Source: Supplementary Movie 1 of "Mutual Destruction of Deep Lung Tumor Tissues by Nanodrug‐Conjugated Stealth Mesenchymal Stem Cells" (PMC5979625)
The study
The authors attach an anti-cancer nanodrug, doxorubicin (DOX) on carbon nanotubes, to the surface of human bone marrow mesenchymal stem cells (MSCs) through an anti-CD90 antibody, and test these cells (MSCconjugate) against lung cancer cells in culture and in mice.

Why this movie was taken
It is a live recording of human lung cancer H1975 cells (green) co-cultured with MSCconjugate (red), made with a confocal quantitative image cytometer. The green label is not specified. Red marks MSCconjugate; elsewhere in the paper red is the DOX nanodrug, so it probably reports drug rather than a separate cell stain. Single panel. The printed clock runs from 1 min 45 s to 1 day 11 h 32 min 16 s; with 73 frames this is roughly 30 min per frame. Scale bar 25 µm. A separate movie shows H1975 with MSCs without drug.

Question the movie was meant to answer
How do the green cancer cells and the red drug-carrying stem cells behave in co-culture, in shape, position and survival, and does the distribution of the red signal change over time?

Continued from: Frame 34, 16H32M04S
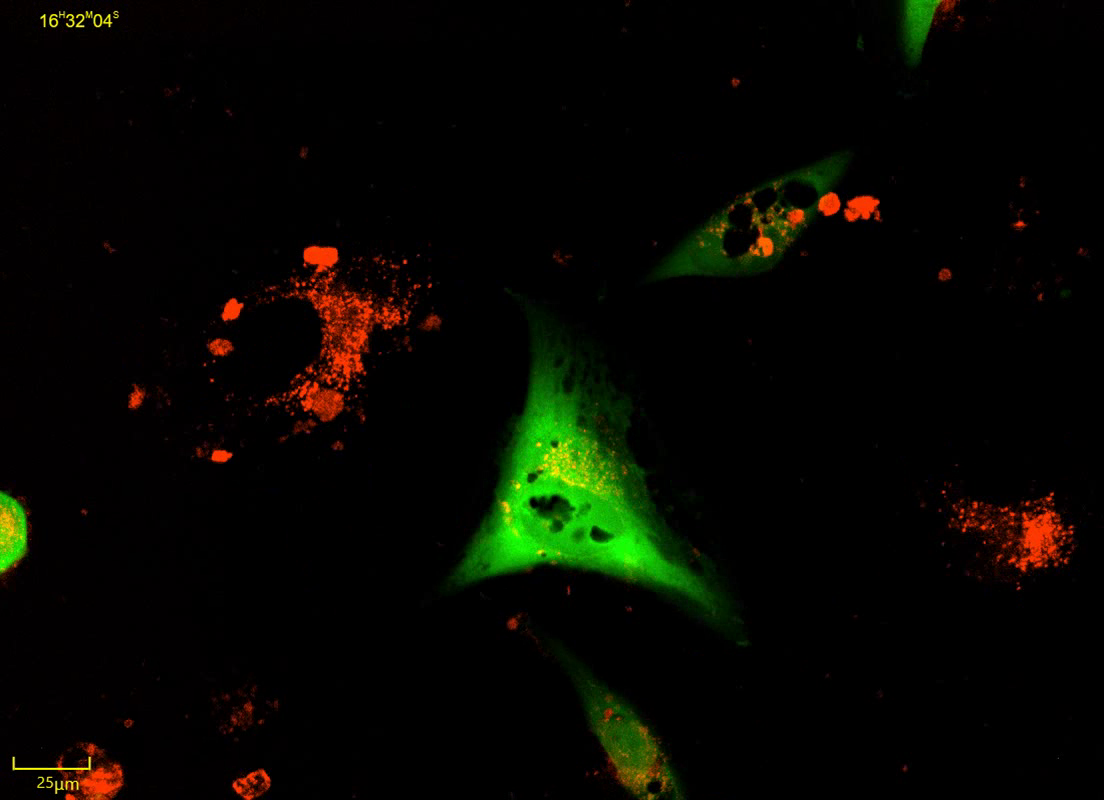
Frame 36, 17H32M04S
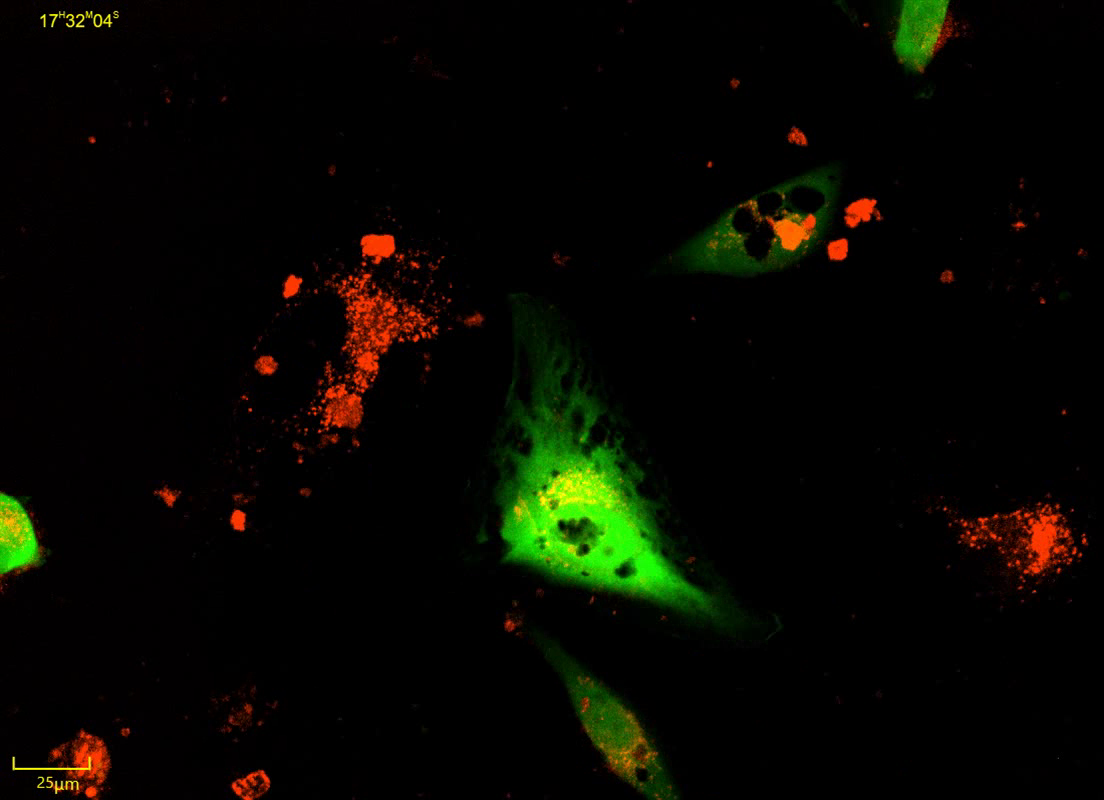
The central cancer cell is drawing in around its nucleus. Its lower-left corner shortens slightly, then largely withdraws by 17h30, while label thins above and gathers below. Irregular label-free gaps riddle the upper cytoplasm and right flank, through vacuolation, a lamella thinning as it retracts, or both. The drug puncta compact into a cap on the nuclear rim, consistent with dynein-driven endolysosome clustering. From 17h a faint diffuse drug signal also rises over the nucleus, about twofold, while the puncta-free tail hardly changes. It could be drug escaping endolysosomes, or out-of-focus puncta in a thickening cell. One void slides from over the nucleus toward its edge, favouring a cytoplasmic vacuole there, but the main cluster remains unresolved. Stress looks likelier, though death is not evident.

The left MSC reverses toward this cell, shifting its cargo about 10 µm, mostly within the first half hour, and its leading clump closes from about 29 to 10 µm from the cancer cell. Its lower clumps instead travel 20 to 33 µm downward, so the MSC is probably elongating.

In the upper cancer cell, two inner clumps converge between the vacuoles, so last interval's apparent fragmentation was probably partly reversible clustering or focus. A docked clump slides about 15 µm and ends just off the label, arguing against its uptake.

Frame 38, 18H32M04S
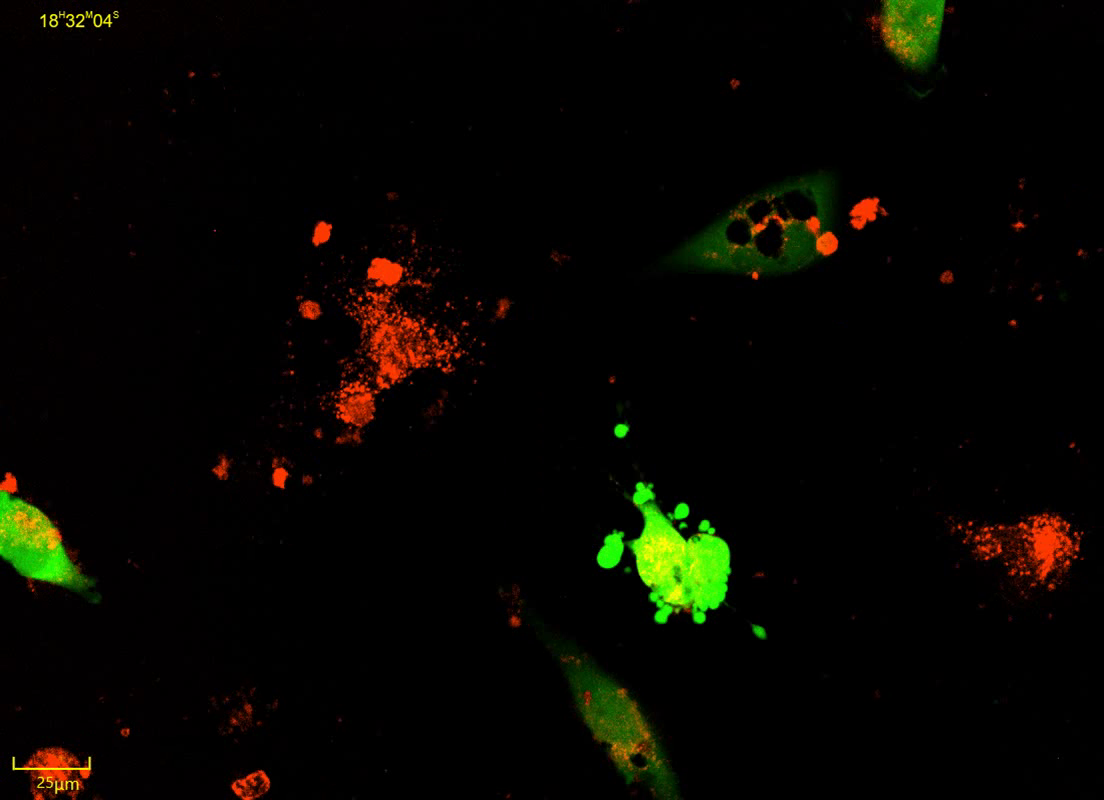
The central cancer cell dies, the first clear death in this movie. At 18h it is still spread, with its apex and lower-left margin fraying, dark voids over its nucleus and a diffuse drug signal there nearly twice its earlier level relative to the label; by 18h30 its roughly 130 µm length has collapsed into a blebbing body under 50 µm. Beads left near its former apex and tail look like torn-off retraction remnants. Body and blebs keep their label, so gross leakage has not occurred, favouring apoptosis over primary necrosis. Caspase-activated ROCK1 and actomyosin contraction commonly drive such blebbing [PMC8087448], but no marker proves it here. Doxorubicin damage, lysosomal injury and unrelated death remain possible causes. The left MSC's leading clump lies about 9 µm from the fraying apex just before collapse, so contact by its unlabelled margin is possible, but the voids came before this approach.

The upper cell stays intact despite older vacuoles, so vacuolation alone does not predict prompt death. Its large inner clump shrinks and vanishes from view, through dispersal, loss or defocus.

The left MSC then draws its outlying clumps inward by about 20 µm, keeping its cargo without blebbing. The left-edge cancer cell re-extends a process.

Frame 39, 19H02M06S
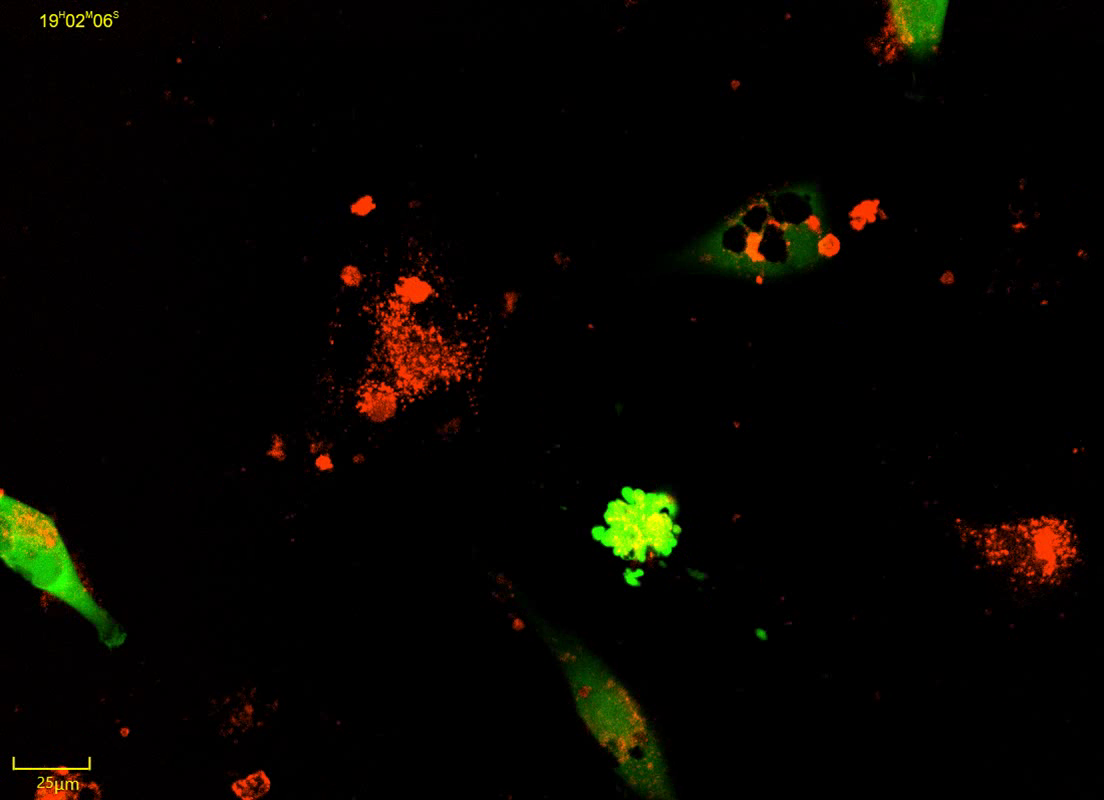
The dying central cancer cell compacts further: its blebbing body shrinks from about 45 µm to 27 µm across, blebs now crowd its whole surface, and the neck-like process left at the last frame is gone. It also shifts roughly 18 µm, probably because its last adhesions gave way. Continued actomyosin contraction fits apoptosis, and the retained label argues against gross membrane rupture so far. Drug stays mixed with the label inside, so its location relative to the nucleus is unreadable.

The left MSC crawls toward that side without visibly touching the corpse. Its trailing clumps advance 15 to 19 µm, its leading clump hardly moves, and its cargo follows about 10 µm, as expected when a rear retracts behind a held front.

The upper cancer cell shortens its tapered tip, and a large clump reappears between its vacuoles, so last interval's disappearance was more likely defocus or dispersal than loss. The left-edge cancer cell extends its process another 15 µm, still motile despite its drug puncta.

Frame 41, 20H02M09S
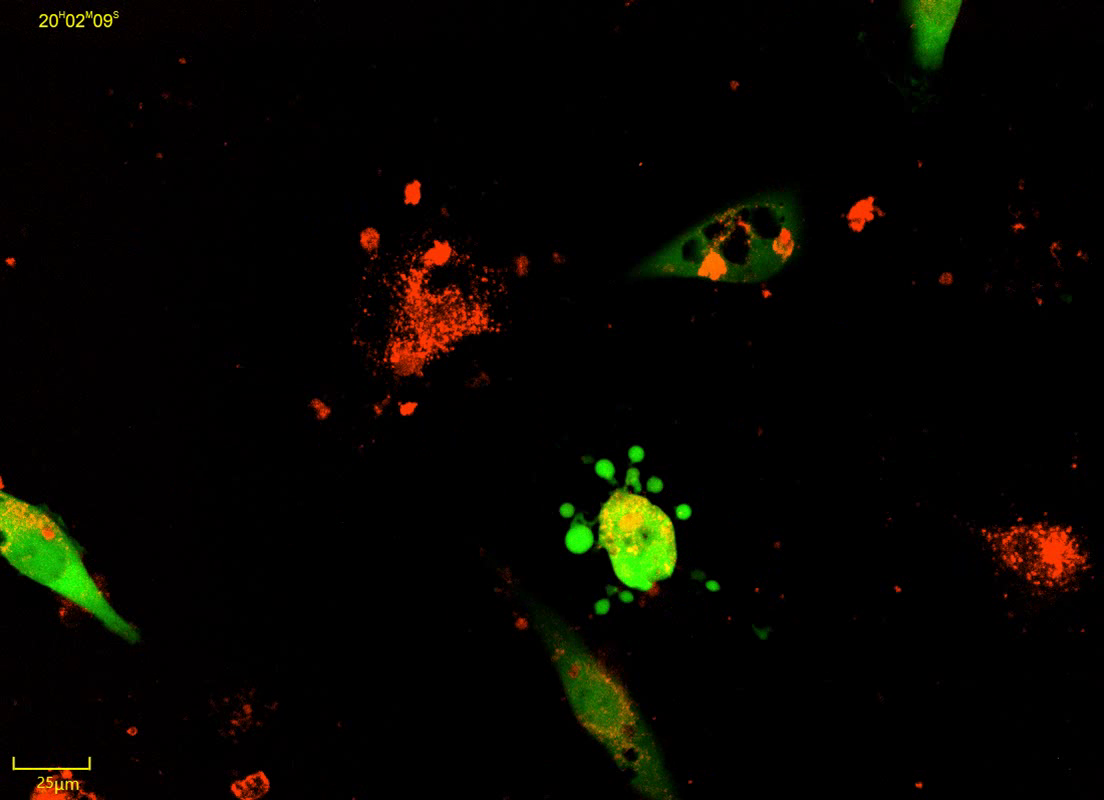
The dying cell moves from dense surface blebbing to fragmentation. Its blebs lengthen by 19h30, including one about 16 µm across on a thin stalk. By 20h the core is a smooth oval of 25 by 32 µm, ringed by round bodies, some still on stalks, as in late apoptosis. The giant bleb has gone while the core's lower half has become label-rich and puncta-poor, so it may have been reabsorbed; detachment is also possible. The bodies hold label but little visible drug, which stays punctate in the core, so organelle-bound drug is not obviously being shed in them. Retained label still argues against rupture, though the smoother surface could mean contraction is ending and swelling beginning.

The left MSC turns away from the corpse, carrying its cargo about 13 µm toward the upper cancer cell as rear clumps catch up by 19 to 32 µm.

That cancer cell re-extends its tapered tip. Its docked clump now lies inside the outline, reopening uptake that I had doubted, while its former neighbour is left behind, probably substrate-bound.

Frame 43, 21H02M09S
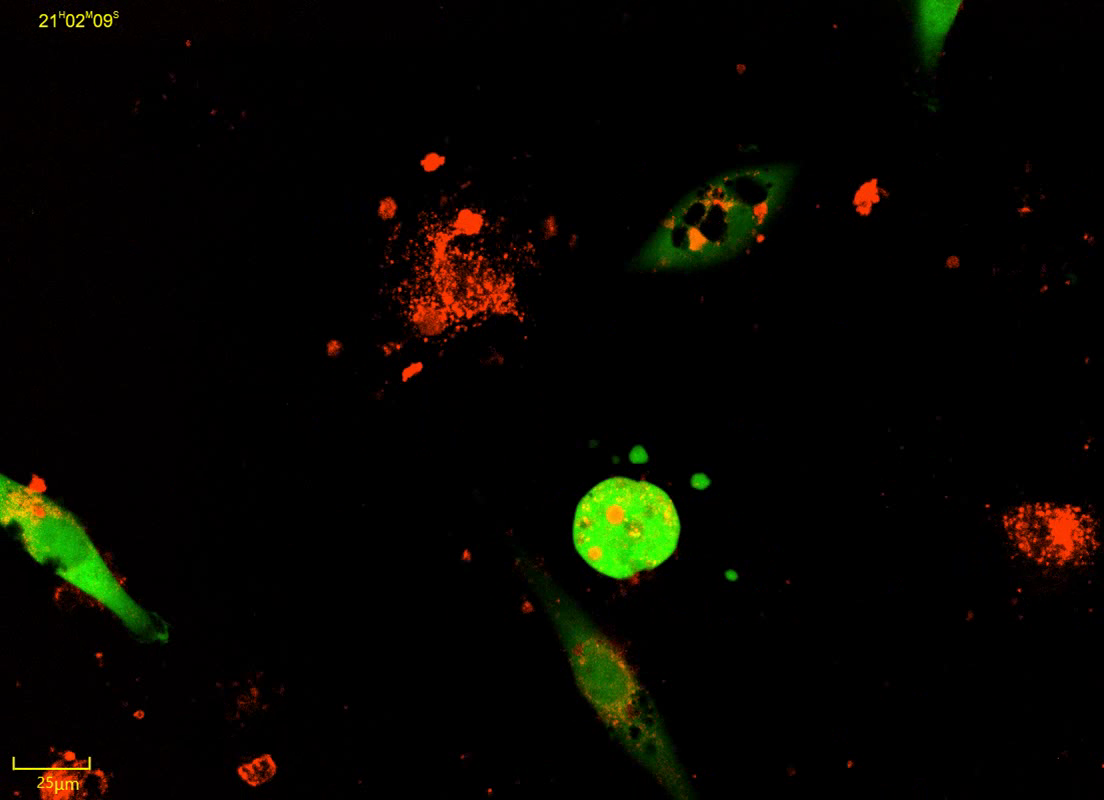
The dying cell has passed from blebbing into swelling. Its core rounds up from 25 by 32 µm to about 34 µm across by 21h, while most surrounding bodies disappear and only a few outlying ones remain. The largest deforms against the core by 20h30, and the core then expands across that side, so reabsorption is plausible, which makes my reading of fragmentation partly premature. Failing ion pumps and water entry, with the contractile cortex relaxing, would explain this progression towards secondary necrosis. Retained label still argues against gross rupture. Drug stays punctate, with two round inclusions, perhaps swollen endolysosomes.

The upper cancer cell remains alive, sharpening into a spindle. Its large clump is now wedged between vacuoles, strengthening the case for uptake. The cancer cell below the corpse shows more small vacuoles, but its nucleus has no obvious drug.

Discounting a shift shared by debris, the left MSC carries its cargo about 9 µm further towards the upper cancer cell, its rearmost clump catching up by 14 µm.

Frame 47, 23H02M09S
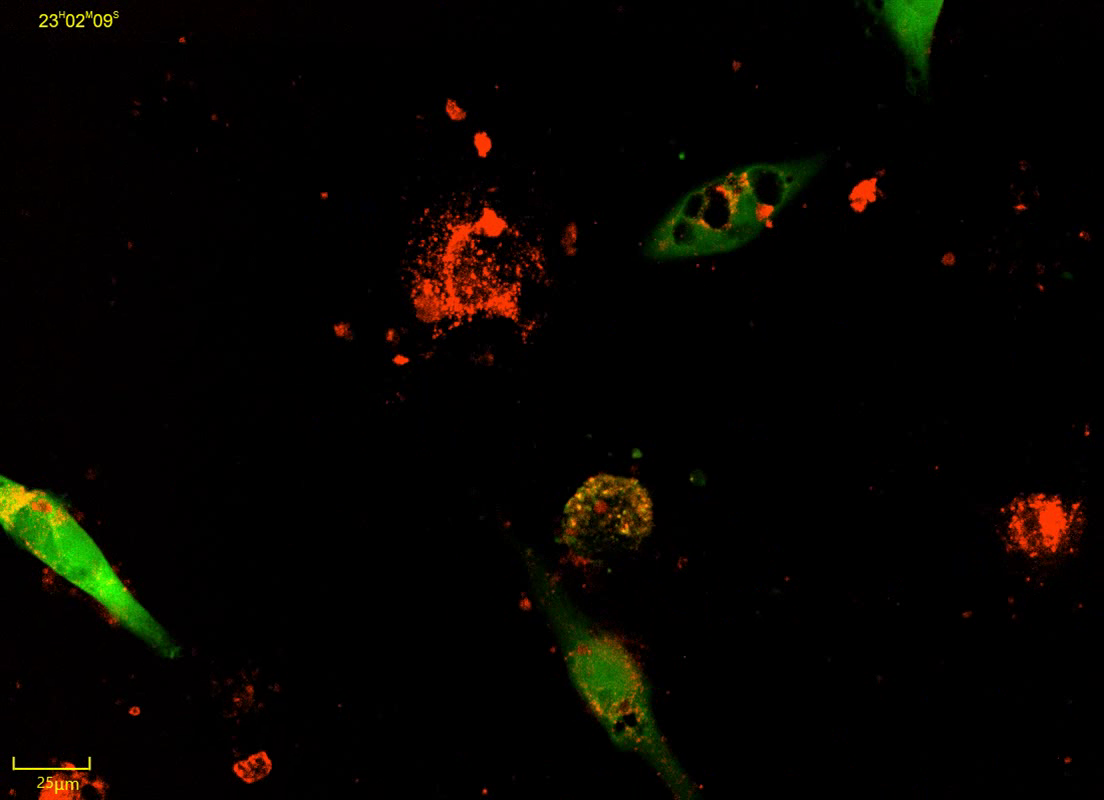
The dying central cancer cell bursts, completing the slide into secondary necrosis. Between 21h and 21h30 nearly all its label disappears while neighbours keep theirs, so soluble contents probably escaped through a ruptured membrane. The swollen sphere, about 34 µm across, collapses into a ragged ghost of roughly 28 µm that changes little afterwards. Nearby blebs fade in the same half hour, so they were either leaky too or still connected to the core.

The drug signal largely stays behind as puncta, suggesting it is held on nanotubes or in organelle remnants rather than free. One round inclusion survives; I called these swollen endolysosomes, but drug-bound condensed chromatin is also possible.

The cell below keeps its shape, with no obvious nuclear drug. In the upper cell, the wedged clump thins to puncta along the vacuole walls, consistent with dispersal or defocus. The left-edge cell extends further as a margin clump moves over or into it.

The left MSC's main cargo stays nearly in place, moving about 4 µm, while one flank clump travels roughly 38 µm beyond it, probably with an advancing margin.

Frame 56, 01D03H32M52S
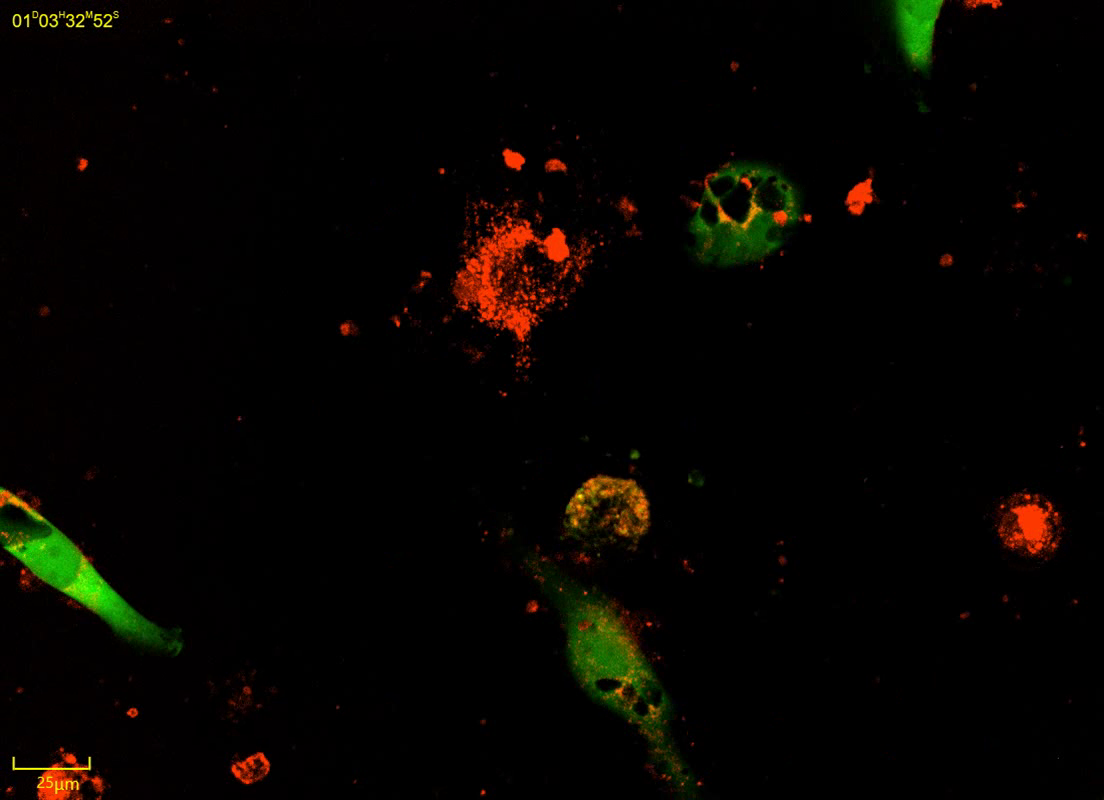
The upper cancer cell is rounding up, and vacuolation has spread to other survivors. Its spindle, about 65 µm long, pulls in both tips between 24h and 26h, then stays a roughly 34 µm disc whose large vacuoles are split by drug-lined strands. Lost adhesion with cortical tension would explain this. The central cell also contracted before dying, but here there are no blebs or label loss; stress is likely, death unproven.

The left-edge cell opens a drug-rimmed void roughly 20 µm long beside its nucleus by 23h30, and the cell below the corpse gains vacuoles among its puncta. Swollen endolysosomes overloaded with nanotubes fit, though unproven. The left-edge nucleus shows no obvious drug; the other nucleus remains a gap in the drug signal but carries a faint haze, which dense puncta above or below it could produce.

The left MSC carries its cargo about 15 µm toward the upper cell, extends a puncta-bearing strand behind, and leaves one clump on the substrate. The cancer cell's withdrawal keeps the gap open. The right MSC's cargo tightens into a round cluster, probably as that cell contracts. The ghost keeps its puncta but loses its remaining round inclusion, leaving chromatin or organelle unresolved.

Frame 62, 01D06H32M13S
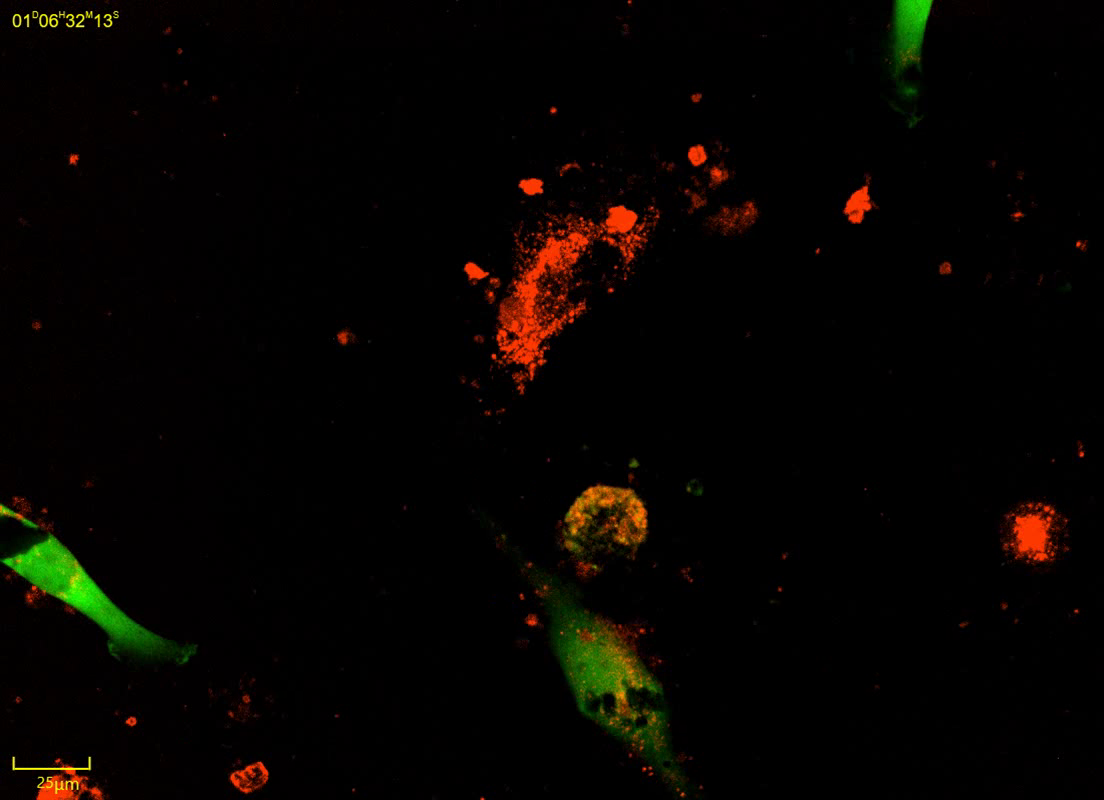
The upper cancer cell dies, the second clear death, after carrying large vacuoles for about 20 hours. It remains a broad vacuolated disc until 28h30, with a drug clump docking on its margin at 28h and the left MSC's leading puncta about 17 µm away, then collapses within half an hour into a knobbly body about 20 µm across. Its label concentrates and the large vacuoles vanish, consistent with cell shrinkage and cavities compressed or emptied. By 29h30 it has dimmed by about a third with barely any swelling, and by 30h the label is gone, so its membrane has probably ruptured. Membrane failure follows collapse within about an hour, against nearly three in the central cell, and without the ballooning seen there. Dispersed drug puncta remain, again suggesting carrier- or organelle-bound drug; lysosomal injury and DNA damage remain possible causes.

The left MSC persists, bending its cargo into an elongated crescent and moving its large clump about 22 µm toward the remains. This does not prove drug transfer or corpse uptake.

The top cancer cell's tip barely advances once stage drift is discounted, but a dark gap opens in it. The cell below the older ghost stays spread and vacuolated.

